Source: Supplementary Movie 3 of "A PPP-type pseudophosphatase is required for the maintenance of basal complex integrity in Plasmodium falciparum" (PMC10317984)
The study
In red blood cells the parasite divides by schizogony: dozens of daughter cells (merozoites) form inside one parent and are separated during segmentation. The basal complex is a ring-shaped structure at the leading edge of each forming daughter's inner membrane complex. The authors tag the protein PfPPP8, lower its level by withdrawing anhydrotetracycline (ATc), and examine the basal complex.

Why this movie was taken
It is the control of a matched pair, a PfPPP8-smV5-Tet; PfBLEB-HaloTag schizont under PfPPP8-sufficient conditions (with ATc). Magenta is PfBLEB, a basal complex protein, labelled with a far-red HaloTag ligand; no other structure is marked. Live confocal stacks, 20 min apart according to the text, are shown as a 3D rendering in a single panel. The methods give imaging sessions of 6.5 h; no clock is visible in the two frames checked, and the span of this clip is not stated. Scale bar 1 µm.

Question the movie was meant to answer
How do the size, shape and arrangement of the PfBLEB-labelled structures behave over time when PfPPP8 is present?

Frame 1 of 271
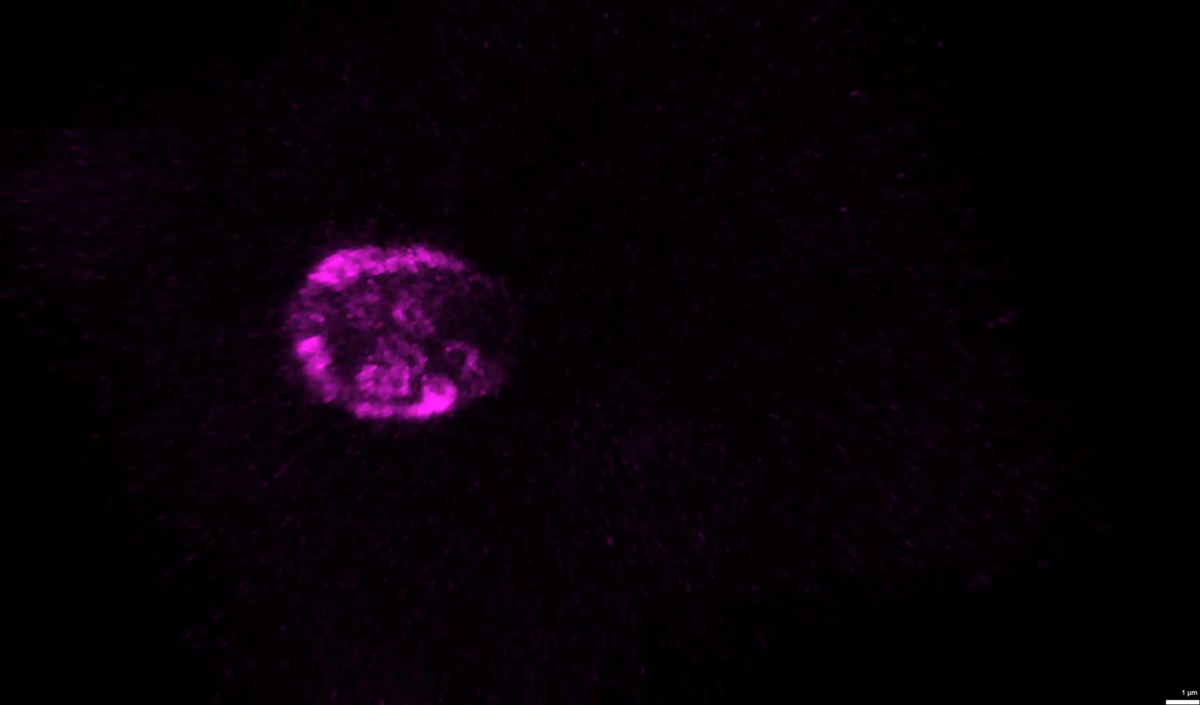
A *P. falciparum* schizont inside its red blood cell is partitioning shared cytoplasm among dozens of future merozoites. Each daughter grows an inner membrane complex (IMC) from its apical end, at the parasite surface, inward around its nucleus and organelles. The basal complex rides the growing edge as a ring. Other work indicates that these rings start small, widen to about the merozoite's girth, then narrow at the basal end as each daughter is pinched from the residual body. PfBLEB marks the rings, while nuclei, IMC and plasma membrane are unseen. ATc keeps PfPPP8 expressed, so this cell should show the normal course, testing whether rings stay separate, uniform and ordered as they expand and contract.

PfBLEB already lies in a shell roughly 6 µm across, with most signal near the parasite's periphery and a few open loops of about 1 µm facing the viewer. Basal complexes have therefore probably assembled and sit close to the surface, as expected early to midway through segmentation, before deep inward travel. The brighter peripheral bands are probably neighbouring rings seen edge-on and overlapping in projection, though clustered or uneven PfBLEB could look the same. Individual rings cannot be counted here, and one frame cannot tell expansion from contraction.

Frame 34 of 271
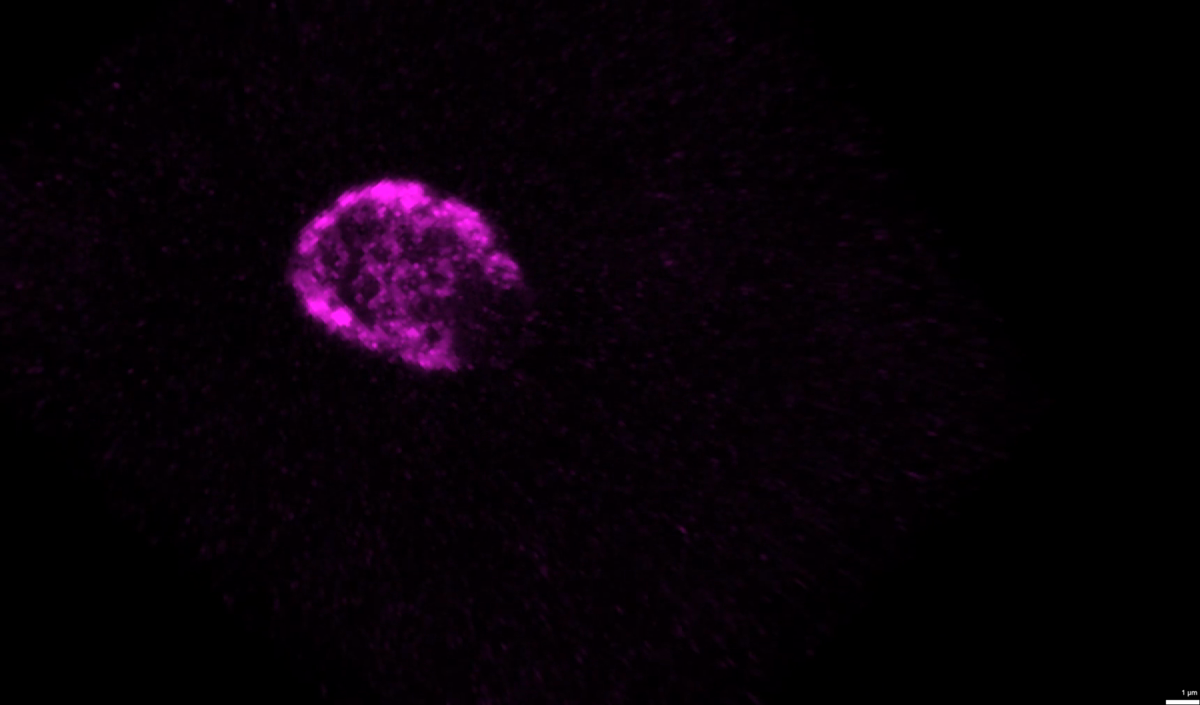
The schizont has probably advanced by two imaging intervals here, about 40 minutes at the stated 20-minute spacing, although the turning of the rendering largely hides it. The PfBLEB pattern and the background specks are replaced at two separate moments, while between them the same structures simply rotate. The streaks seen when the stack is side-on reflect poor axial resolution, not stretching rings. The array stays a shell, now about 7 by 6 µm, with no clear expansion, contraction or inward travel of the basal complexes.

The face now in view shows PfBLEB packed into many small loops and spots, many with dark centres roughly half a micrometre wide, suggesting many daughters building neighbouring rings at once. That supports the earlier guess that the bright peripheral bands are adjacent rings overlapping in projection. The first stack showed fewer loops and separate bright bands; rings may have been added or rearranged since then, but a different viewing angle could also explain the difference.

One side of the parasite has little PfBLEB in both face-on views, so the gap is probably real; perhaps the food vacuole or residual cytoplasm displaces daughters there, but neither is labelled. Brighter signal here could reflect viewing angle as easily as added PfBLEB.

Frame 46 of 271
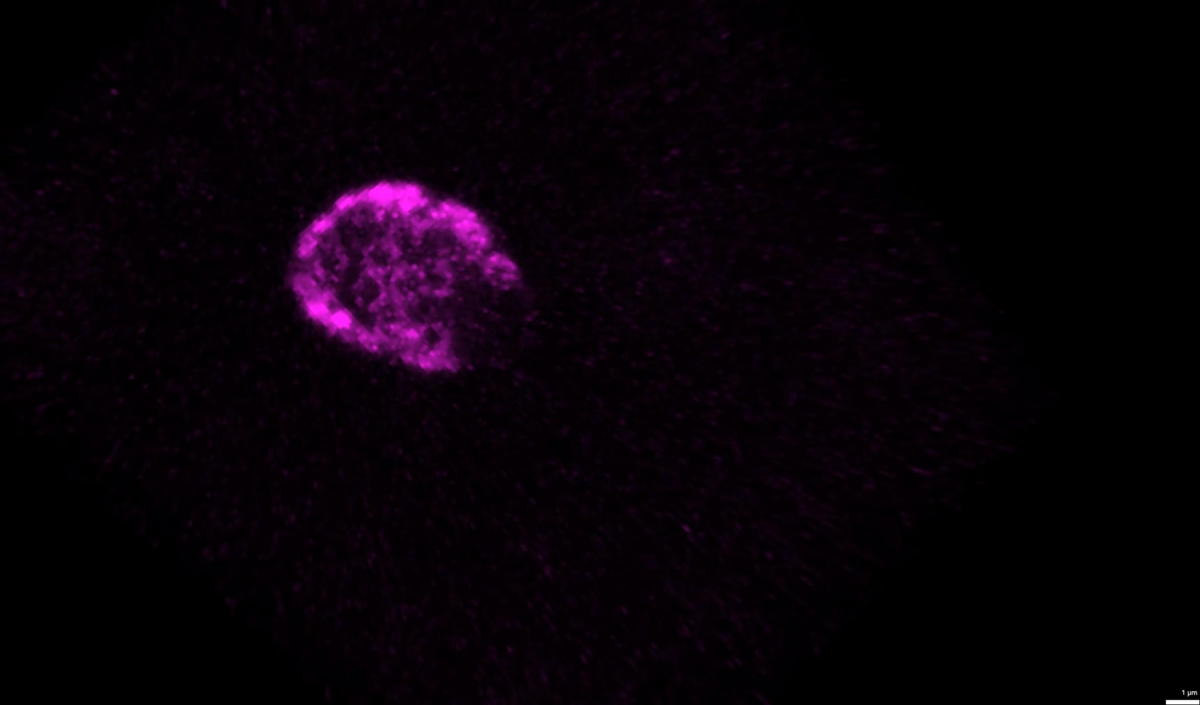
The schizont's basal complexes show no resolvable change here: the PfBLEB loops, the bright peripheral clusters and the poorly labelled side all keep their relative places and sizes. Even the random background specks persist, shifted only slightly as the view tilts, so this is almost certainly the same stack rather than a stretch of segmentation.

The stillness therefore does not show that the rings are stable or paused, since ring growth and contraction would have to be read between stacks about 20 minutes apart. What this view does give is a clear face-on picture of the third stack, the first with the view nearly still: many small, closely packed loops in a shell about 7 by 6 µm, as expected if dozens of daughters are building their IMCs in parallel. Loops that keep their dark centres through the small tilt are probably true open rings, not chance overlaps of spots, although touching neighbours still cannot be separated reliably.

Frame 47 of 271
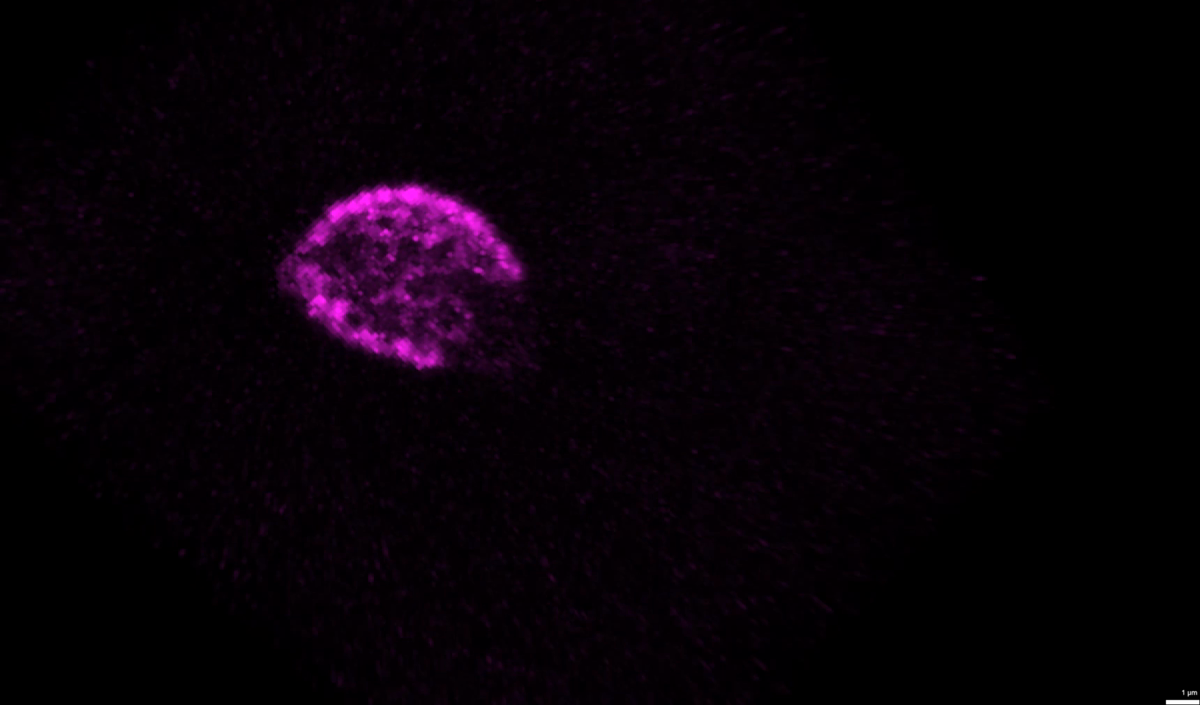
The schizont has probably moved on by one imaging interval, about 20 minutes, and its basal complexes have been rearranged without clearly changing size. The PfBLEB pattern and the random background specks are both replaced in a single frame, whereas they only tilted together before, so this is a new stack rather than a new view.

PfBLEB now forms a smoother, more continuous beaded band along the periphery, where separate bright clumps stood before. The shell keeps nearly the same dimensions, and the loops that can still be made out have dark centres of roughly half a micrometre, so neither general expansion nor contraction is resolved. Daughters probably shifted or tilted as their IMCs grew, but rotation of the whole parasite could also redistribute the rings, and no single ring can be matched across the step.

The poorly labelled side persists with only faint signal, strengthening the view that it is a real gap in the array.

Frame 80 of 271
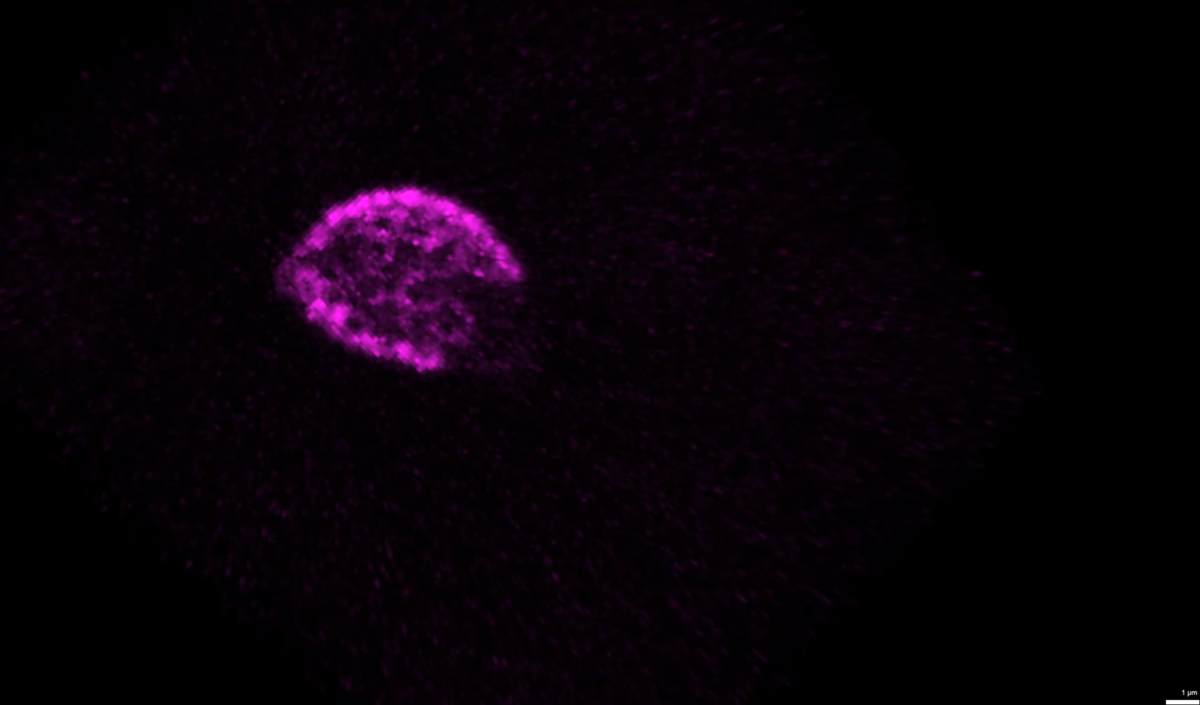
The schizont shows no resolvable change in its basal complexes. PfBLEB spots, dark-centred loops and even background specks keep their relative places through a barely perceptible tilt, so this is almost certainly still the stack that began at frame 47. It adds no developmental time and says nothing about whether the rings are growing, narrowing or paused.

The held view does clarify how the rings are arranged. PfBLEB is strongest along the rim and weaker, but still loop-like, across the face, as expected if rings line a curved shell and overlap in projection where the shell turns edge-on. There is no sign that they have gathered around a central residual body, so the daughters are probably not yet near the end of segmentation. The bright rim stops abruptly on both sides of the poorly labelled region, which fits an array open on that side, although weaker detection there remains possible.

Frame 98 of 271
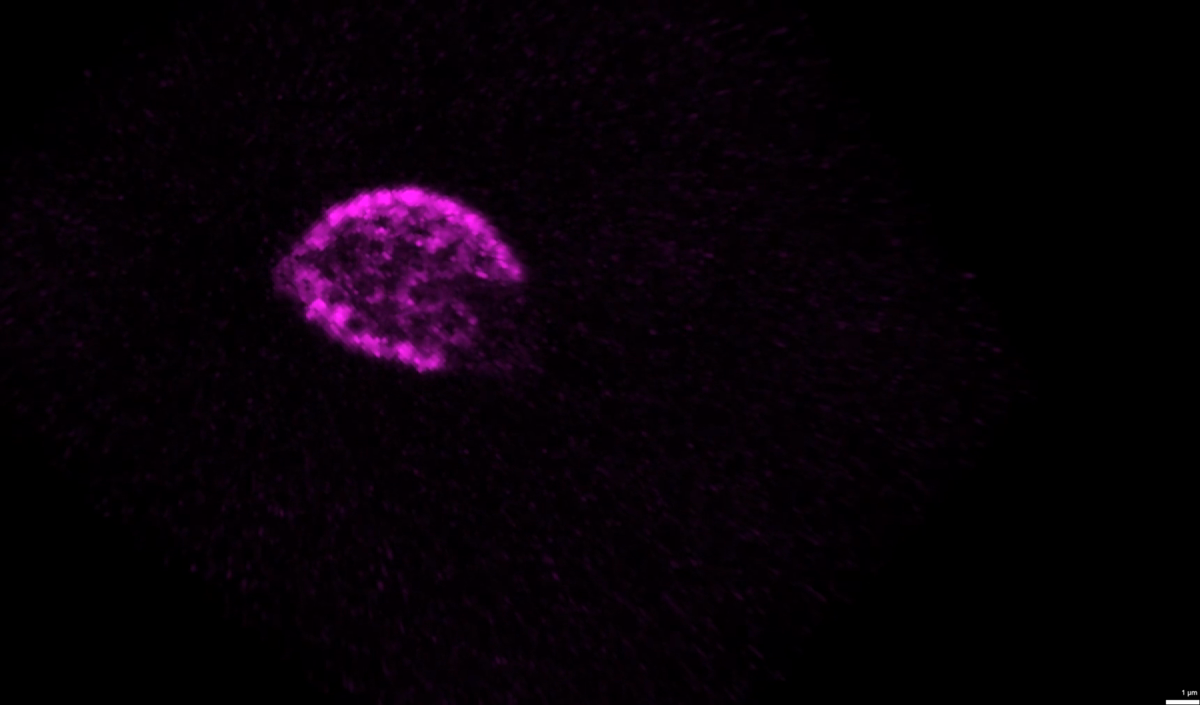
The schizont's basal complexes show no resolvable change. The PfBLEB loops, the beaded rim and the background specks all hold their relative places, apart from a very slight tilt of the view, so this is almost certainly still the stack that began at frame 47. No developmental time has been added, and the stillness cannot be taken as a pause in ring growth or contraction.

The held view shows the poorly labelled region as a cleft running inward from the open side, between two parts of the array, with small dark-centred loops along one edge. Daughters therefore probably build rings right up to this boundary. Residual cytoplasm or the food vacuole could occupy the space, but neither is marked.

The shell measures about 7.7 by 5.8 µm in this view, against 7.5 by 5.8 µm when the stack first appeared. The slow turn of the view accounts for that difference, so it is not growth.

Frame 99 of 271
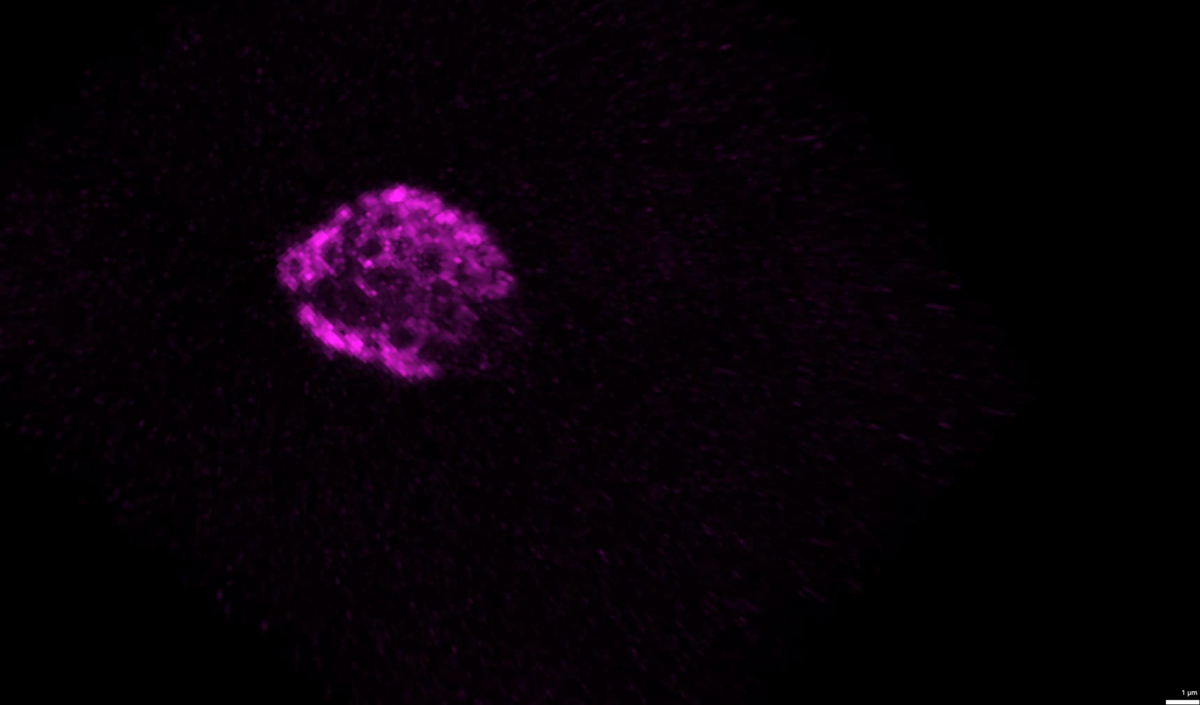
The schizont has probably advanced by another 20-minute interval, because the PfBLEB pattern and the background specks are replaced together in one frame. More basal complexes now appear as separate open rings: the face of the shell carries several clear loops, and a few have dark centres approaching 0.8–1 µm, against about half a micrometre before. This is the first hint of ring widening, as expected while each IMC grows around the broadening part of its daughter. Rings turning toward the viewer could give the same impression, however, and none can be matched across the step.

The whole array stays similar in size, about 7 by 6 µm, and the rings still line its surface, so there is no sign of general contraction or inward gathering. The cleft described at frame 98 is now largely occupied by faint, loop-like PfBLEB, so it was probably not a fixed boundary, and a narrow break has appeared in the opposite rim. Daughters have probably shifted or the parasite has rotated; the lower part of the original open side remains weakly labelled.

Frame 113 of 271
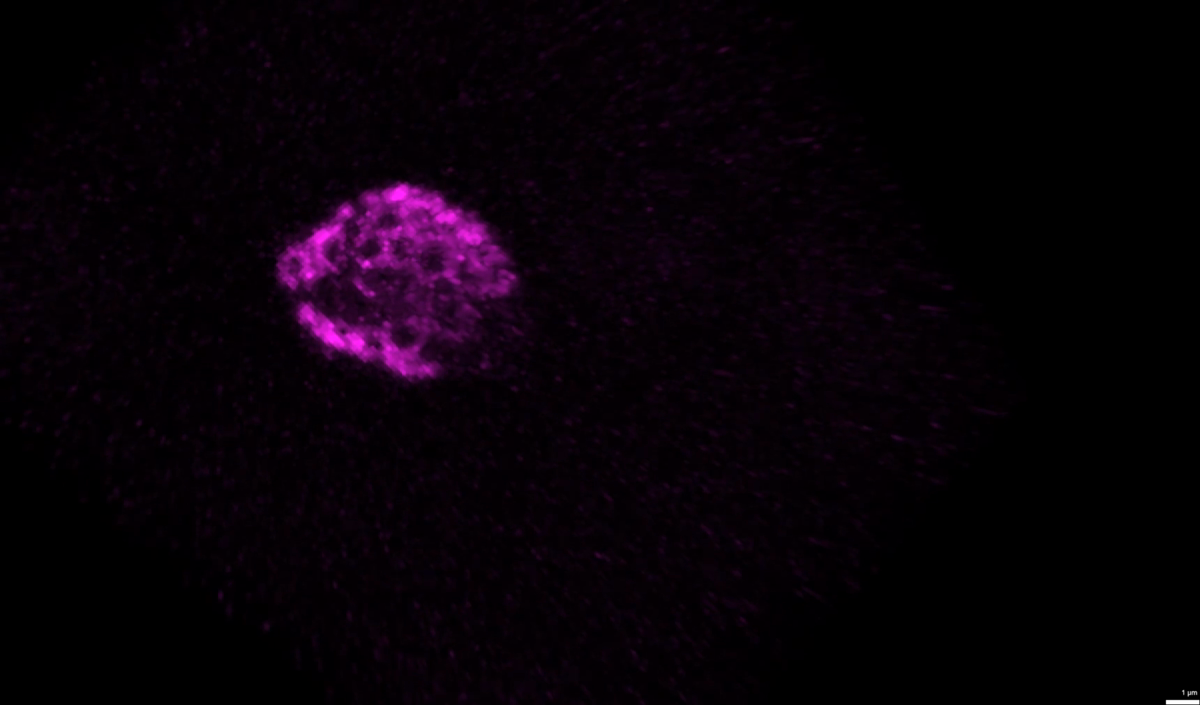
The schizont's basal complexes show no resolvable change. PfBLEB loops, rim clumps and background specks all keep their relative places through a very slight tilt, so this is almost certainly still the stack that began at frame 99, with no developmental time added. The hint of ring widening is therefore neither strengthened nor weakened; the next stack has to test it.

The held view does show that rings differ in apparent size within one parasite. A nearly complete loop beside the lower rim has a dark centre of about 0.8 µm, while a ring at the pointed end of the array has one nearer 0.4 µm. Daughters may be slightly out of step in building their IMCs, but a tilted or overlapped ring would also look smaller. The narrow break in the rim leads into a dim patch within the array, so some space between daughters probably remains there, though what fills it is unlabelled.

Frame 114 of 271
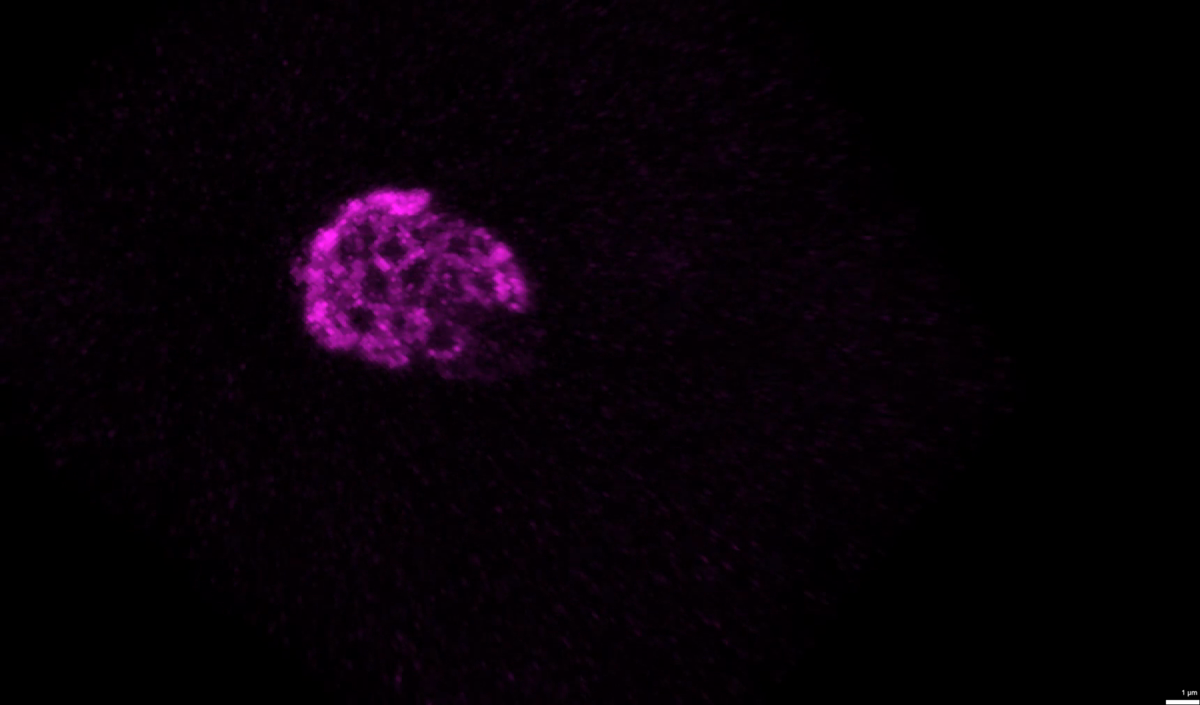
The schizont has probably moved on by another 20-minute interval, since the PfBLEB pattern and the background specks are again replaced in one frame. Its basal complexes remain open: several rings face the viewer, near the middle, along the lower rim and beside the weakly labelled side, with dark centres of about 0.7–0.9 µm. Finding such rings in a second consecutive stack modestly supports the widening suggested at frame 99, as expected if each IMC is enclosing the broad part of its daughter, but there is no clear further step and no ring can be matched between stacks.

The narrow break in the rim has closed and the pointed end has become rounded, so that space was not a lasting boundary; daughters shifting or the whole parasite rotating could explain both. The shell stays about 7 by 6 µm, with no inward gathering or general narrowing. The original open side persists, with one nearly complete ring at its edge and only faint PfBLEB beyond.

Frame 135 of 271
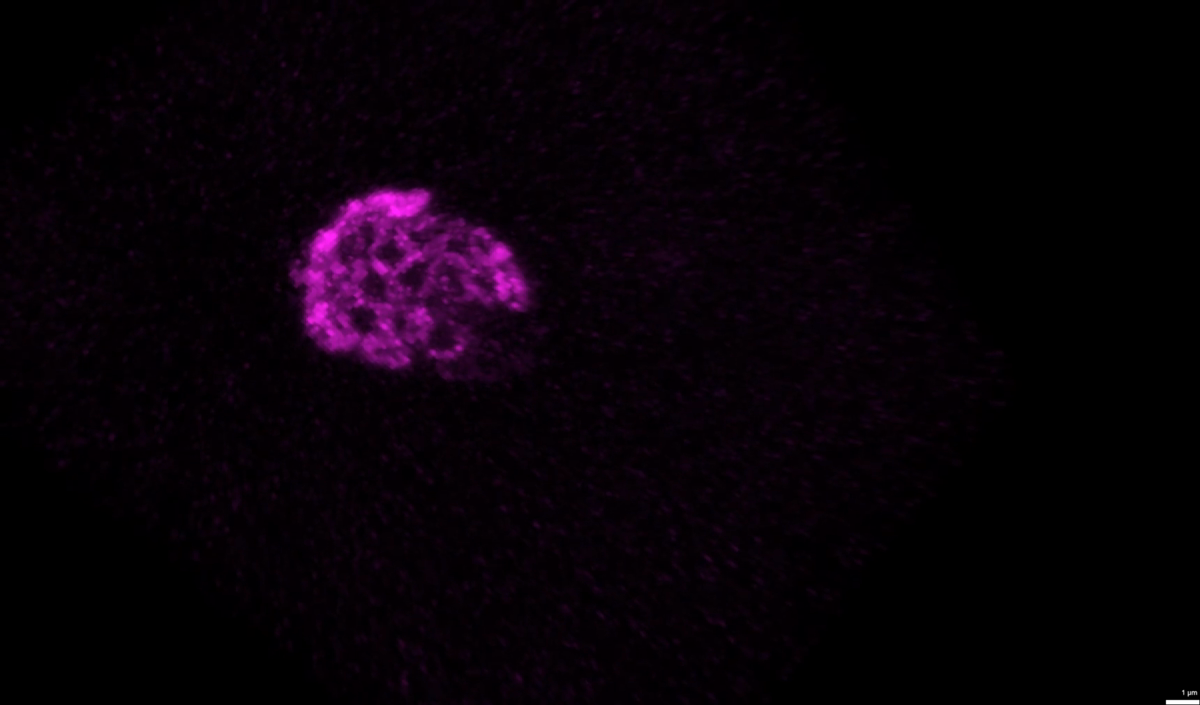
The schizont's basal complexes show no resolvable change. PfBLEB loops, the thick clump on the rim and the background specks keep their relative places through a barely perceptible tilt, so this is almost certainly still the stack that began at frame 114. It adds no developmental time and cannot test whether the rings are still widening.

The held view does show how tightly the daughters are packed. Several open rings appear to share borders, and one near the middle looks more angular than round. Neighbouring daughters may be pressing on one another's growing edges, but overlap of rings at different depths could produce the same outlines.

The ring beside the weakly labelled side, called nearly complete at frame 114, is better described as a bright arc with a fainter remainder. A tilted ring or uneven PfBLEB would explain this as well as a real break, so it is not evidence of a defective basal complex.

